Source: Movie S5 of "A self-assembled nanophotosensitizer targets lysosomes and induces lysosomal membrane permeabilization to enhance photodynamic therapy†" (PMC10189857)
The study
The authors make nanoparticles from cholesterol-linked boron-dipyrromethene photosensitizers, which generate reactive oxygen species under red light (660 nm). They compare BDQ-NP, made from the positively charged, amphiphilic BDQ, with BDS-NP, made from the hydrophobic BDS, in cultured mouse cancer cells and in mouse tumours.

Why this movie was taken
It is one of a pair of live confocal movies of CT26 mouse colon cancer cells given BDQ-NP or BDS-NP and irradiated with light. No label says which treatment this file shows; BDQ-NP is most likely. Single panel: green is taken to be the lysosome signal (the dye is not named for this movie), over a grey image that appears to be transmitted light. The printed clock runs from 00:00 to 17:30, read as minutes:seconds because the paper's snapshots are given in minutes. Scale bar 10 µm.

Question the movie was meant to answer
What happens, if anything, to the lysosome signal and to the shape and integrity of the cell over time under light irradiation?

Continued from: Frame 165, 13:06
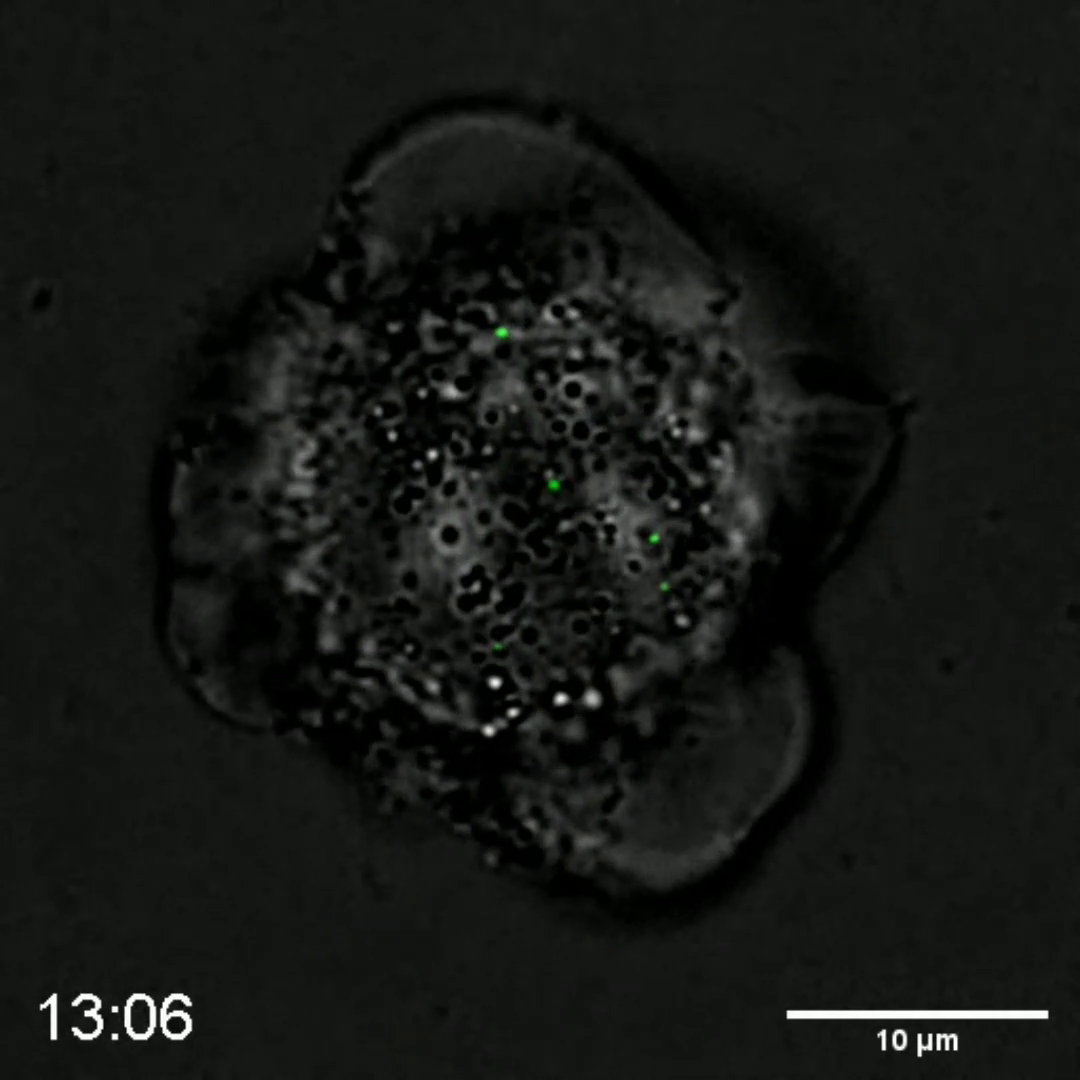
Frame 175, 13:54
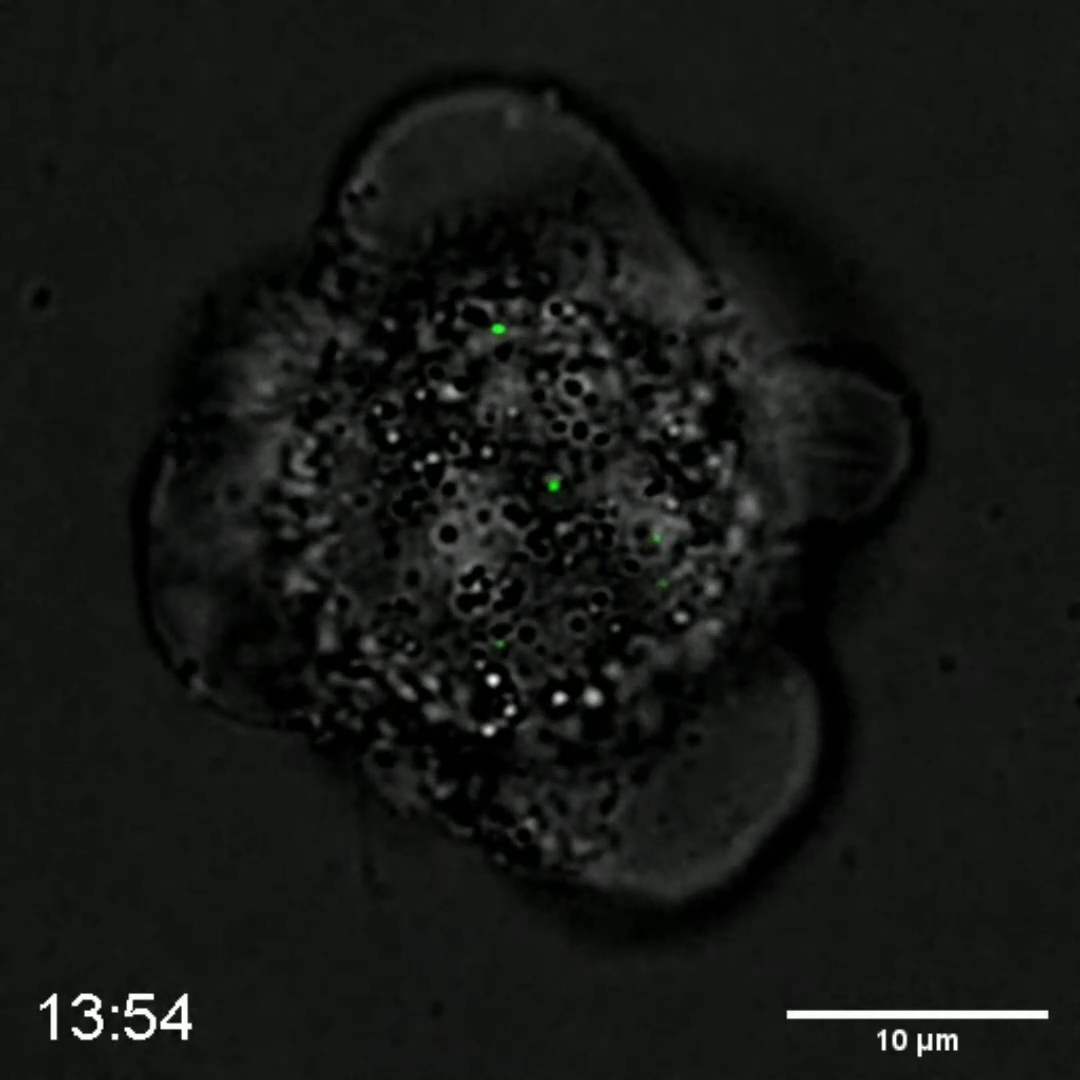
The cell's surface is losing its last local restraints, so the remaining lobes relax into smooth, pressure-rounded domes. The right lobe's taut point disappears between 13:18 and 13:30, and the lobe then rounds out with little extra reach. This supports an anchoring retraction fibre that detached or let membrane slide past it. Fine streaks still cross the lobe's base, perhaps stretched membrane folds or actin remnants. On the left flank, the notch between two bulges fades and one dome pushes out by about 1 µm, probably as another cortical attachment peels. The top and lower-right domes rise by less than 1 µm, but the top dome's right shoulder draws slightly inward, so membrane and fluid may be redistributing as well as accumulating. Rims remain continuous, without evident rupture.

The top and central lysosomes hold their marker. The one right of centre drops at 13:12, partly recovers by 13:30 and ends weaker; that reversal fits focal movement better than simple leakage. The lower-right survivor dims to a trace.

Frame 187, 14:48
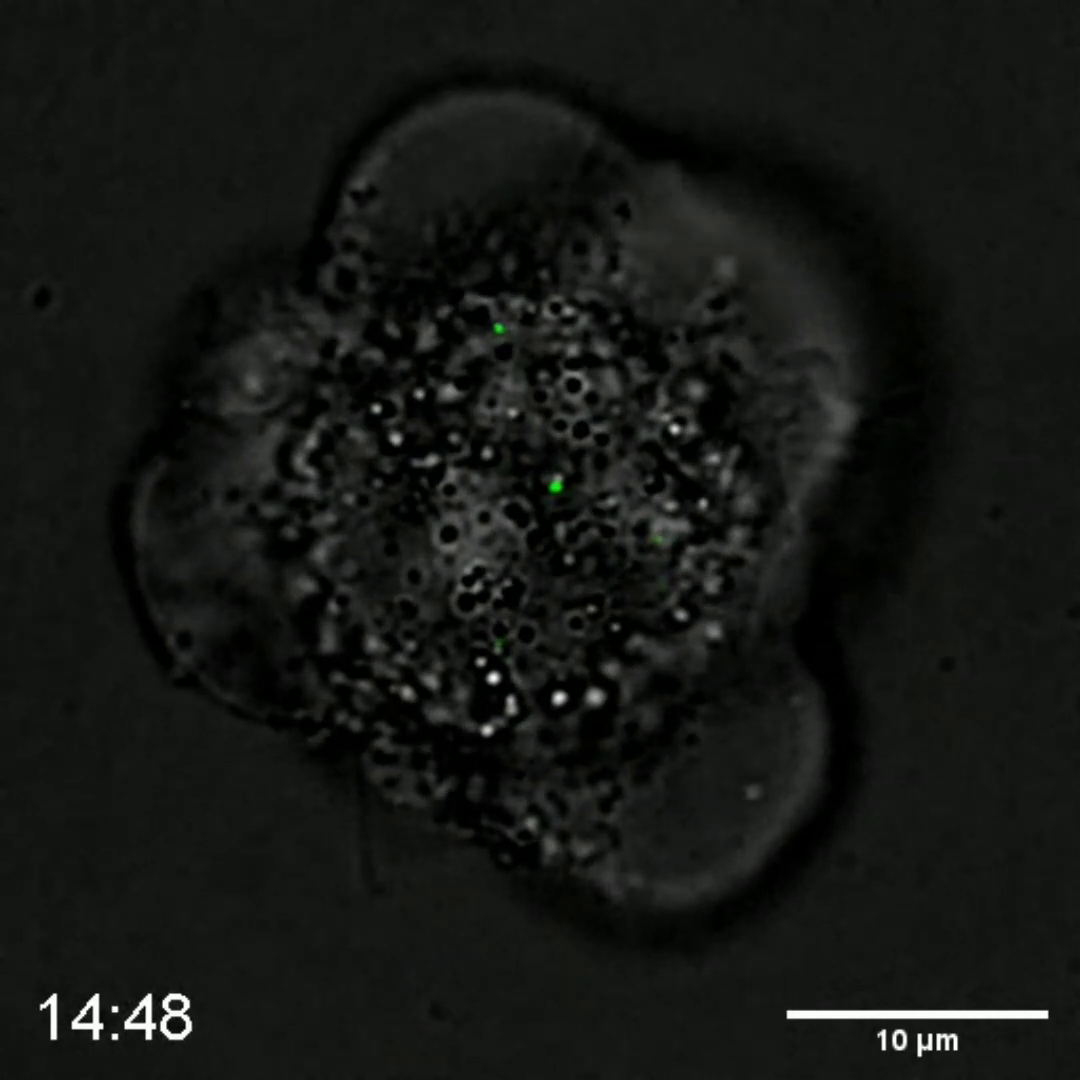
The cell is pooling its separate blebs into one large bulge over the upper right, and the right lobe is the loser. Between 14:00 and 14:24 that lobe loses its neck, draws back about 2.5 µm and wrinkles, while a pale, blurred swelling, probably above the focal plane, broadens beside it. The cleft with the top dome holds until 14:42 and is bridged by 14:48. The retreat is probably not healthy cortical recovery: a wider, less curved bleb expands at lower pressure, so it could take membrane and fluid from a smaller neighbour once their bases connect. The lobe's tip is pointed again, with faint fibres beyond it, so the anchoring I thought released at 13:30 probably persists in part.

The left dome advances about 0.7 µm and a granule appears inside the lower-right dome, consistent with an open cortical barrier. Rims show no rupture.

The central lysosome persists, but the top one shrinks and dims after about 14:30, and the lower of two faint puncta right of centre vanishes; leakage, pH loss or focus could explain either.

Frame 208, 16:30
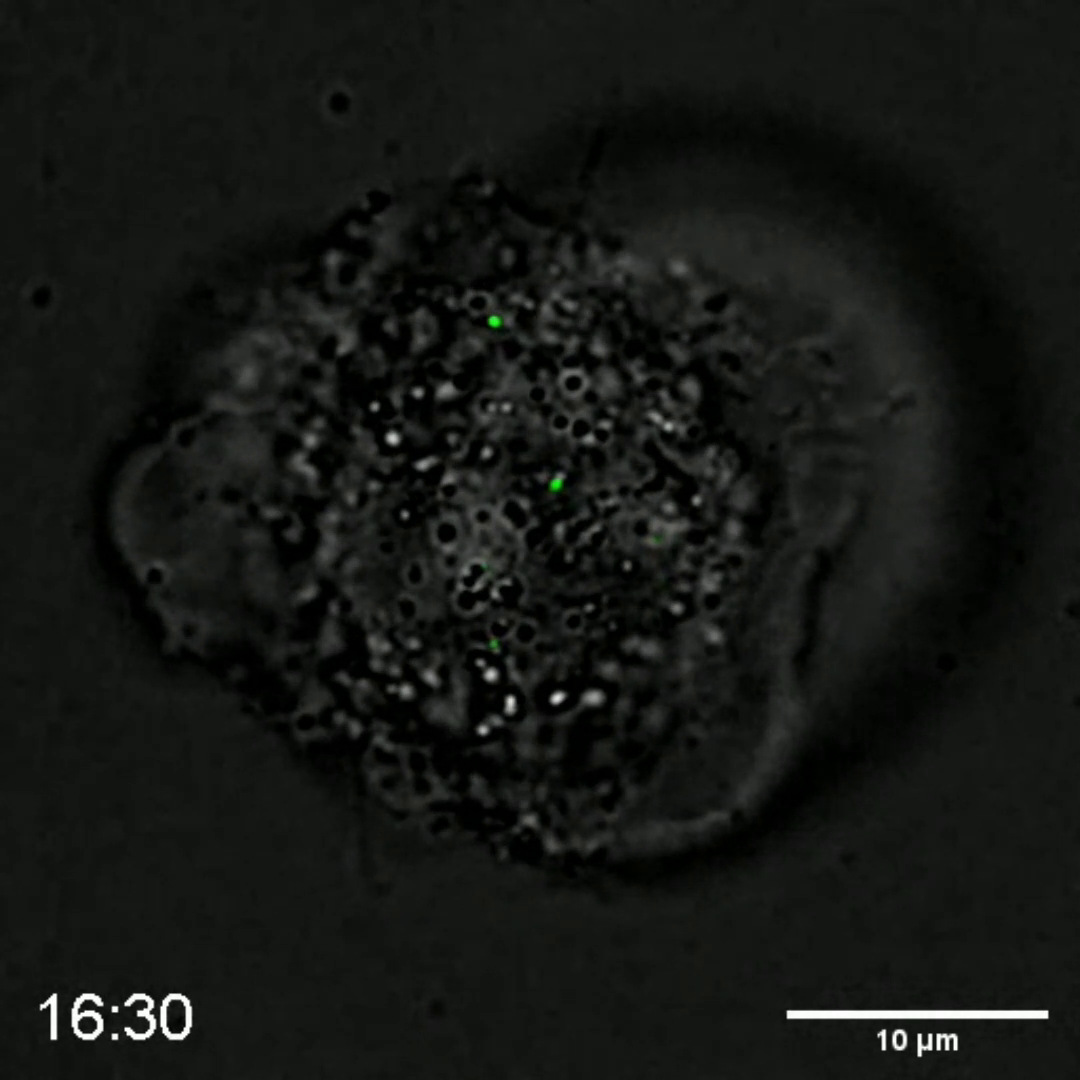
The cell now abruptly empties its top dome into one giant bulge over its right side. The dome's rim drops by about 2.5 µm in a single six-second step, from 14:48 to 14:54, while the bulge beside it jumps outward by nearly 2 µm and the area of the whole outline stays the same. Coming directly after the cleft between them opened, this fits fluid and membrane rushing through a newly joined base into the wider, less curved pocket; escape to the medium should have shrunk the outline, although bulge height is not seen. The dome sinks further by about 15:12, leaving a ragged, granular margin. The lower-right dome then draws in more slowly, by roughly 2 µm from about 15:06 onward, as the bulge extends over it, so it may be draining the same way. The bulge keeps advancing on its right side and the whole outline grows slightly, so water influx probably continues. The old right-lobe folds and fibres stay nearly fixed beneath the bulge, suggesting membrane still anchored to the substrate. The left dome narrows but pushes out slightly. The giant bulge is defocused, but its outline gives no sign of gross rupture.

The central lysosome keeps its marker; the top one rebrightens, dips at 15:54 and recovers, so its earlier fade was probably focal rather than leakage.

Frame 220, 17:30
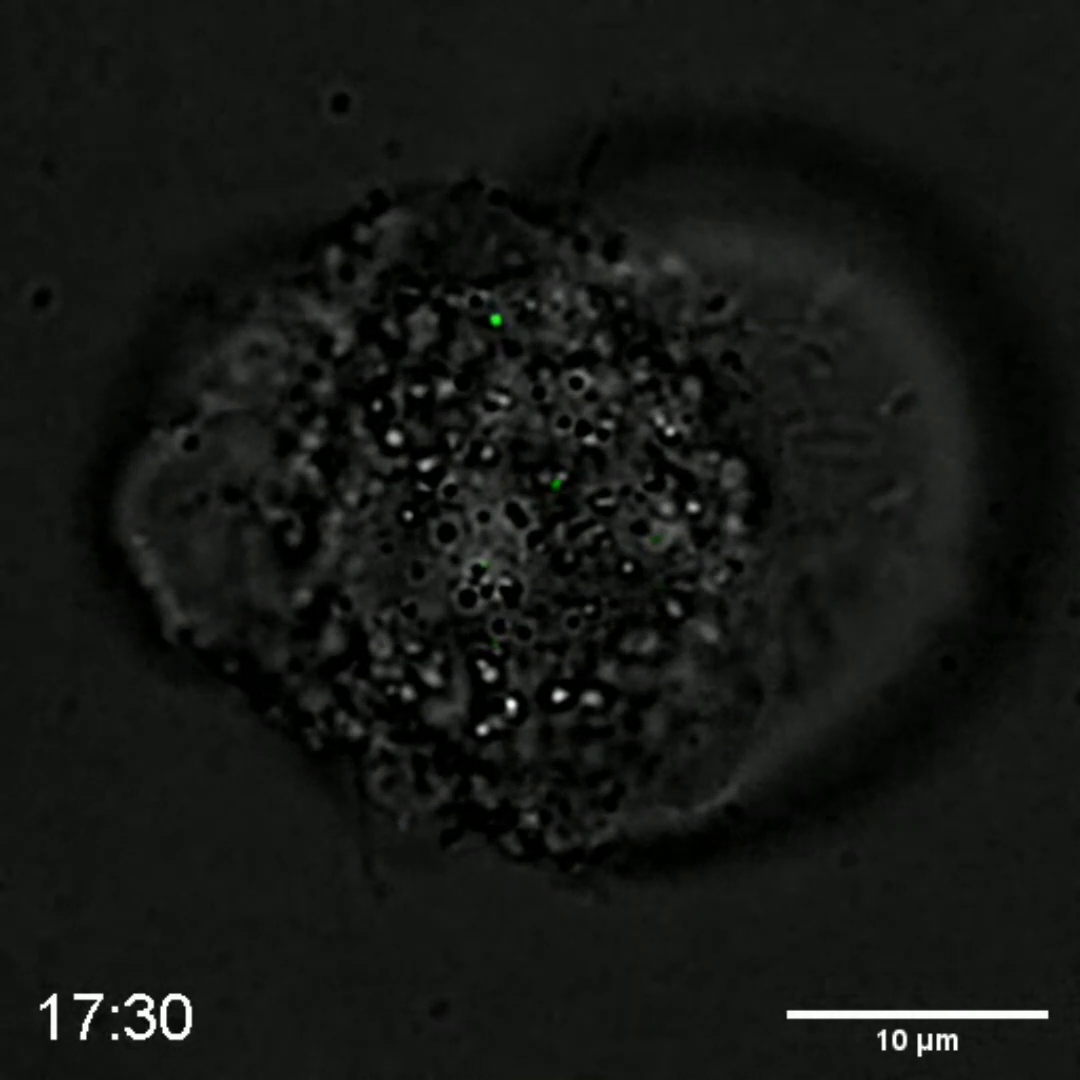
The cell merges what is left of its lower-right dome into the giant bulge, leaving one fluid-filled pocket along the whole right side. The margin between them slips inward and fades from about 16:48 until it can no longer be followed by 17:18, probably as the last cortical attachments peel and the membrane lifts, possibly out of focus. The bulge edges out by about 1 µm and short streaks stay put beneath it, consistent with adhesions or retraction fibres still holding the basal membrane. The left dome keeps its reach while its rim softens, more likely because its edge is leaving focus than because it is emptying into the bulge. The granules stay packed in the core, so gross rupture is still not evident, although small leaks would be invisible without a permeability dye.

The central lysosome, long a survivor, dims steadily to about a third of its 16:30 signal while the top one stays bright; leakage, pH loss or focus could explain it. Overall, lysosomal signal fell first, then the cortex failed and blebs coalesced, suggesting but not proving that lysosomal damage contributes to this swelling, necrosis-like injury.

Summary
Lysosomes hold the marker in sealed, normally acidic compartments, while cortical actin braces the plasma membrane against internal pressure. Light-activated photosensitizer probably oxidises nearby membranes and disturbs both. At 00:00 this CT26 cell has dozens of labelled lysosomes and a fringed, bleb-free margin. The pooled lysosomal signal falls unevenly to about a third by 02:24 and a quarter by 03:24, levels off until 05:12, then declines to about 2% by 17:30. The cell first draws in slightly. Blebs appear from about 02:42, spread after 05:54 and ring most of the cell by 08:06. Most persist, although the first on the right margin fades by 06:12, suggesting that the cortex fails faster than it can be rebuilt, while water entry probably adds pressure. Cytoplasm and granules enter some blebs from about 10:54, and between 11:48 and 13:06 neighbouring blebs join into broad domes as their remaining attachments give way. From 14:00 smaller domes shrink while one giant bulge grows over the right side; the top dome drops into it within seconds at 14:48 to 14:54. By 17:30 the bulge occupies that whole side and the cell's outline is roughly twice its 05:12 area. The granular core stays packed, one lysosome remains bright, and gross rupture is not evident.

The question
The movie answers the question partly. The change in shape is clear: the intact margin at 00:00 carries small blebs at 05:12, rounded blebs at 10:06, broad domes at 13:06 and one giant bulge at 17:30. Lysosomal signal falls strongly, mostly in the first three minutes, and begins falling before clear blebbing. The companion movie, with the same clock, shows a cell whose puncta signal rises about 2.4-fold, whose organelles keep moving and which does not bleb, so bleaching or imaging alone is an unlikely cause. Leakage and pH loss cannot be separated, and focus explains some changes, because several puncta faded and recovered. Integrity is unresolved: outlines persist, but small membrane leaks would be invisible. Neither movie names its treatment, each follows one cell, and dark and light-only controls are absent, so the contrast fits a photosensitizer difference but cannot establish BDQ-NP plus light as the cause.

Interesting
1. Smaller domes retreat as the giant bulge expands (14:00 to 16:30). The top dome's rim falls about 2.5 µm in six seconds, just after its cleft with the bulge opens, while the bulge jumps outward and the outline's area is unchanged. Connected blebs probably pass fluid and membrane to the widest, least curved one. I am fairly confident for this step, less so for the slower lower-right retreat. Volumetric imaging with membrane and cytosolic dyes, plus photobleaching one bleb, would test exchange.

2. The core keeps its granules packed while the large blebs remain mostly granule-poor (10:06 to 17:30). A cytoskeletal or gelled network may trap organelles while fluid escapes; granule movement had already slowed by about 03:24. The pattern is clear, the mechanism speculative. Tracking inert particles of different sizes, with actin and vimentin labelled, would test it.

3. A few lysosomes outlast close neighbours. The largest central one fades from about 05:45 and never returns, whereas the one beside it disappears and returns several times and one near the top is still bright at 17:30. Survivors may carry less photosensitizer or repair their membranes better. Confidence is low, because those reversals show that organelles move in depth. Three-dimensional imaging of photosensitizer, a pH-insensitive lysosomal cargo and galectin-3, with light-only controls, would separate dose, leakage and pH loss.

